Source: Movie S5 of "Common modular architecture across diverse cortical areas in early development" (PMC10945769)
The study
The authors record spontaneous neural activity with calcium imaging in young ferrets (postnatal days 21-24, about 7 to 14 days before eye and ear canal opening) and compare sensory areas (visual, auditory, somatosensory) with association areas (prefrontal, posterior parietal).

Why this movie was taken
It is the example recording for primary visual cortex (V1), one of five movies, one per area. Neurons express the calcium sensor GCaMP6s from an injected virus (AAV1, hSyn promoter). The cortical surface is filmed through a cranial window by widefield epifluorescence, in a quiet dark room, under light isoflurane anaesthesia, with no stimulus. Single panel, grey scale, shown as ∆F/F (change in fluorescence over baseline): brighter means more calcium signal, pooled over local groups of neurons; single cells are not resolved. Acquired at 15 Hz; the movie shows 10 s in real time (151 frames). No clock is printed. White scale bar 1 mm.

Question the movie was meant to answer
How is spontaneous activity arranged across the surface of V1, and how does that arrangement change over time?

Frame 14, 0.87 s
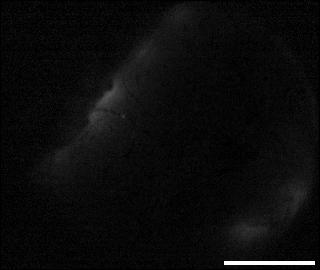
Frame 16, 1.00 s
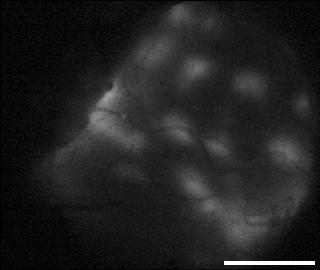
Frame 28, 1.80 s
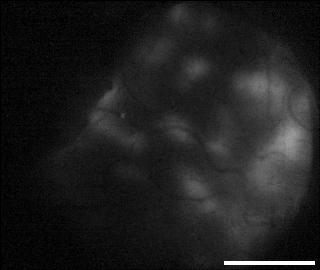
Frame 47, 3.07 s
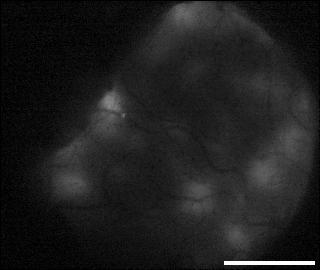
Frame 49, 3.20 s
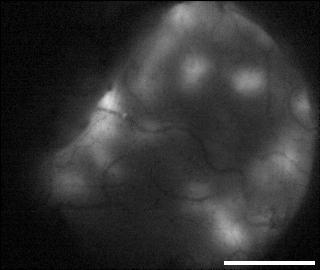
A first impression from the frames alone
Modules are reused in changing coalitions, with individual members dropping out. Seen: one interior population fires in bursts 1, 3 and 5 at nearly the same place, and two far-side groups also return. Another interior site joins only bursts 1 and 5, and bursts 2 and 4 share a different set. The earlier notes give pattern correlations of about 0.5 within each grouping and little overlap between them. Established: correlated modular patterns are known in young ferret V1. Inference: the unit of recruitment may be the single module, drawn all-or-none into one of a few overlapping assemblies, not a fixed global pattern. Partial membership is less expected from one rigid template.

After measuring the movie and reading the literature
Active patches return in changing, overlapping groups
In one ten-second film of young ferret visual cortex, three of five activity bursts reuse many of the same small patches while some patches are missing, shifted or weaker from burst to burst, an example of the varied, overlapping networks that the authors and their follow-up paper already describe.

Neurons in immature ferret visual cortex fire together in patches, or modules. The first reader saw patches return in changing company. In this one movie that is right. The added idea, single modules drawn all-or-none into a few assemblies, cannot be settled by five bursts.

I isolated each burst's new signal by subtracting the decayed remainder of earlier ones. Four of ten burst pairs are alike (1-3, 1-5, 3-5 and 2-4; r 0.51-0.56); the other six match no better than rotated and shifted surrogates. The upper interior module and two far-side groups fire in bursts 1, 3 and 5. A second interior module fires in 1 and 5 and is missing from 3. That absence is real down to about 10-20% of its usual size: its contrast is 1.1 SD above empty cortex, and a fifth of its signal, added artificially, would show.

Other members are not clean switches. One site gives 51, 31 and 14 grey units in three bursts; one peak moves 0.17 mm, another 0.11 mm. Of 64 unsaturated comparisons among bursts 1, 3 and 5, 23 are missing and 6 intermediate; a wider search gives 15 and 10, because some patches only shift. A simulated continuum without assemblies gives 14-27% missing and 21-23% intermediate in equally similar pairs, so missing members alone prove nothing.

One result goes against a simple continuum. Five independent draws from that model yield four or more similar pairs with probability only 0.018-0.026 at dimensionality 8-10, and 0.004 or less at 11-13. The bursts are more grouped than independent draws, through true clustering or a short-lived state; the test was chosen after seeing the data.

In the other areas, two of four clips (parietal, somatosensory) contain related, partly overlapping events; prefrontal and auditory clips hold too few.

The source paper states that active patterns vary, that specific sets of modules tend to be co-active and that several networks share each area. Figure 2A appears to show this window: the map seeded on the recurring module is red at its partners and weakly pink at the member that drops out (positions read by eye). A 2025 paper from the same laboratory clusters such events over hours, and optogenetic work shows uniform drive yielding varied patterns.

Inference: the movie illustrates published behaviour. Only the per-module detail is new, and its cause is untested. A participation test in full recordings, 165-521 V1 events per animal, could decide.

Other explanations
1. Clustered assemblies with single modules drawn all-or-none (first reader), about 15%. For: 4 of 10 similar pairs (model P 0.001-0.026), few intermediates at the tight radius (6 of 64), clusters of events in PMC12160389. Against: G, H graded; A moves 0.17 mm and D 0.11 mm; "missing" falls from 23 to 15 of 64 with a looser search. Clustered events without all-or-none modules also fit and overlap with my explanation.
2. Short-lived state within the 10 s, about 15%. For: bursts 1, 3, 5 are 2-7 s apart, and V1 frame autocorrelation falls over several seconds to a small value by 10 s, which includes slow calcium decay (Fig. S2). Against: the closest bursts in time, 1-2 and 2-3, are unrelated. Not testable here.
3. Artefact (below detection, edge glare, drift), under 3%. Against: injection test and empty-cortex null; correlations survive removal of saturated areas; C stays within 3 px.
4. One rigid template with gain changes, under 2%: 6 of 10 pairs unrelated; E and F absent from strong bursts.

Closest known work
Nearest: PMC12160389 (opened; Kettlewell, Sederberg & Smith 2025, same lab). Ferret visual cortex before eye opening, GCaMP8m at 50 Hz: event-event correlations against permutations, clusters recurring over hours, 98.0% of 100 ms events repeated at least once, six largest clusters hold a median 51%; attractor dynamics suggested. Same: recurring groups of modular events. Differs: whole spatiotemporal events, not membership of single modules; no explicit cluster-versus-continuum test in the parts I read.
PMC10945769 (source, opened): varied patterns, co-active sets, multiple networks, low dimension; averages over events.
PMC11109213 (opened in part): uniform optogenetic drive evokes diverse modular patterns (dimensionality 10.9), explained by local excitation/lateral inhibition amplifying noise; mostly evoked.
PMC8654369 (opened in part): same structure in inhibitory neurons; summarises Smith et al. 2018, not opened.
PMC11795307 (listed only): networks across age.
Left as new: only the per-module description (absent, displaced, graded) in one clip.

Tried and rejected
Below-detection dropout of E: rejected by injection test and empty-cortex null. Chance overlap of blobs: rejected by surrogates for 4 of 4 similar pairs. Edge saturation as the cause: excluded, result unchanged. Anti-correlated groups: not found (6 of 6 low pairs within surrogates).
A first continuum model gave almost no pairs above r 0.5 and 47% missing members in its best pairs; it was higher-dimensional than the paper's V1 and not matched for r, so matched pairs replaced it. My earlier count (80 comparisons: 29% missing, 14% intermediate) included saturated edge peaks; a check replaces it and is less favourable to my reading.
My automatic onset detector missed the weak burst 4, so V1 burst frames were set by hand.

